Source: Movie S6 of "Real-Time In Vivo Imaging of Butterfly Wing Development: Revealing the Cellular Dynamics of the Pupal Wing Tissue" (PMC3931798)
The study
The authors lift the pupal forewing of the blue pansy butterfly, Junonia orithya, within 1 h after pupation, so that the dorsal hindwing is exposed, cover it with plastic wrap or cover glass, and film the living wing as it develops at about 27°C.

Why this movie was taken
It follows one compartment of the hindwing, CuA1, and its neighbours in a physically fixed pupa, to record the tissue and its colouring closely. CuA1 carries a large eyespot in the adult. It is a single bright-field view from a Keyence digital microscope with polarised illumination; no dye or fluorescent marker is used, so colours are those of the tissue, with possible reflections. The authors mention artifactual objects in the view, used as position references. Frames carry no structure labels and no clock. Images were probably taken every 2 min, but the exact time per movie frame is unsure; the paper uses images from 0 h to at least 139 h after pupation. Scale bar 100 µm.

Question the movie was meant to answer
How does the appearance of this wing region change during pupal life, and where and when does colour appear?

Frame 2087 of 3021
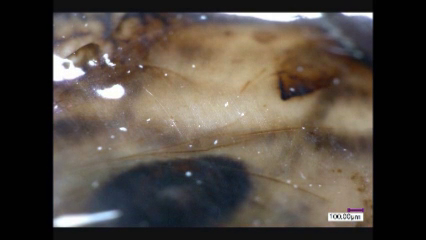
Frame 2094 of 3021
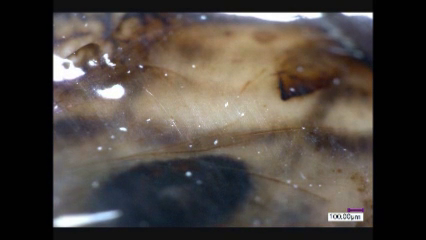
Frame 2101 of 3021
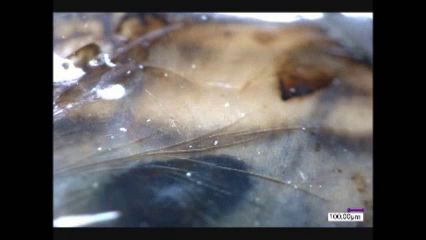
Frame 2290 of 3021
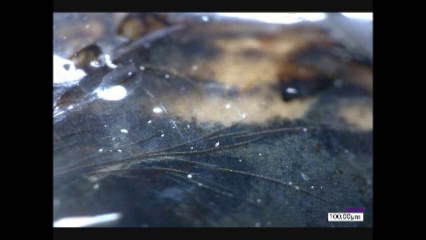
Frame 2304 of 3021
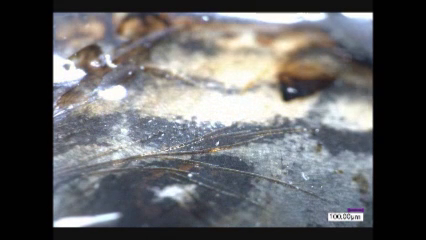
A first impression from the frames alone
The distal band darkens first near the two veins but ends broken into pale gaps near those same veins. Seen: in frames 2087-2101 the first dark patches of this band lie at both sides of CuA1, close to the former tracheal courses, while the stretch between is only brownish. By 2156 the band looks continuous. Once the scales look dry (2304, and 2587-3018), pale or thinly speckled gaps interrupt it near the nearer vein and at the crease ends, close to where the farther trachea ran. Inference: veins may supply pigment precursor or oxygen early, while cells over the vein take a non-melanic fate, so the band is built compartment by compartment. Alternatively, the early dark was partly wet tissue over a fluid-filled vein space and contained little melanin. These readings conflict about where melanin synthesis begins, and the notes do not compare the two patterns.

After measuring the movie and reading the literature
Dark band: weak at one vein, not reversed
In this film the dark band beyond the eyespot is weak over one vein from the start, and at the other vein it darkens first just beside the spot that later looks pale, so no strip of wing was seen to go from darkest to palest.

One result goes against a simple answer, so it comes first. At the right vein (M3/CuA1) the earliest darkening of the whole band does begin beside the vein, on its M3 side: frame 2039, against 2045-2047 farther in, and the lead survives subtraction of nearby ground. The first reader was right about that patch. What does not follow is the reversal. That patch stays the darkest part to the end. The late pale gap is its neighbour on the CuA1 side, which had ordinary darkness until 2095 and became paler only across the optical change at 2101.

At the left vein the claim fails. Darkening is weakest there throughout (K at 2095 0.41-0.46, against 0.83-0.97 in the CuA2 patch and 0.61-0.77 in most of CuA1). The vein-to-flank brightness ratio is 1.19 at 2071, 1.42 at 2155 and 1.81 at 2323, so the gap was never closed. By half-maximum the vein is not later than its flanks; it is weaker.

The whole-wing movie S1 gives two more crossings. The M2 and M3 bars darken first inside their cells, before the M2/M3 vein and the M3/CuA1 end. S2 and S4 stop before pigment. Altogether the vein is not first at 3 of 4 crossings, the band ends weak or pale at or beside the vein at 4 of 4, and no site of 2 in this movie goes from darkest to palest. These are two pupae.

My reading, about 70% likely, is that the band is laid down as compartment segments with weak melanin across veins. It has limits. CuA1 does not start at its centre: its flanks slightly lead. M3 is cut by the frame. The film shows where and when tissue darkens; vein supply, cell fate and drying of scales are untested.

The source paper already covers the core. Fig 10c, from this movie, marks the left patch as the parafocal centre spreading laterally, and the text describes a single central fragment and doubts precursor supply as the cause. Figs 1 and 9 show bars broken at veins without comment. Fig 8 uses this movie only for vein distance and Fig 7 concerns contractions. The twelve-species study describes late vein blackening in Danaus genutia, and Dll along veins is known in this species.

What remains is an early one-sided start at one vein in one animal, not seen at the same vein in S1. I score the finding as ordinary.

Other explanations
(1) Veins supply precursor or oxygen and start the band (about 7%). For: M3 side of the right vein and its strip are early (1 of 4 crossings). Against: 3 of 4. Untested: no staining or tracer.
(2) A one-sided vein-associated dark element at M3/CuA1 begins early and stays dark (about 15% as main cause on the right). For: dark strip along this vein, joined to the M3 arm, and it remains grey late. Against: absent at the same vein in S1.
(3) Early dark is wet tissue, not pigment (about 5%). For: optical jumps. Against: darkening climbs smoothly before them and the patches remain darkest after. Not excluded for the right gap, whose contrast appeared at the 2101 jump.
(4) The right gap truly lost darkness (about 3%): it was never darker than neighbouring CuA1.

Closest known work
Nearest: PMC3931798 (opened, source), same movie and same left patch, read as element centre spreading laterally. Left as new: only the early M3-side start at one vein and the pale vein gaps, both undiscussed there in the text I read.
PMC6237780 (opened): twelve species; black islands expand in J. orithya eyespots; Danaus genutia veins blacken relatively late. No parafocal timing relative to veins in the passages read.
PMC11394314 (opened, passages): Dll along wing veins in this species; parafocal shape depends on eyespots, midline and/or peri-vein areas. No pigment timing.
PMC3368778 (opened, passages): eyespot and parafocal rules by compartment in J. almana.
PMC10746645 (abstract only): vein-dependent precursor transport in Drosophila after eclosion, the supply model; a lead, not tested here.

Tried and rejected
First kymograph path crossed a bright speck at the left vein and missed the CuA1 band centre; re-traced on the darkest row per column, which removed the apparent CuA1 lag but not the left-vein minimum. Brightness across 2101 and 2299 was replaced by local ratios. Ground subtraction did not remove the M3 early start. Fixed threshold was checked against half-maximum, which turned 'late' at the left vein into 'weak'. Not run: registered kymograph after 2335 (inspected by eye), adult scale survey and enzyme staining (not possible here).

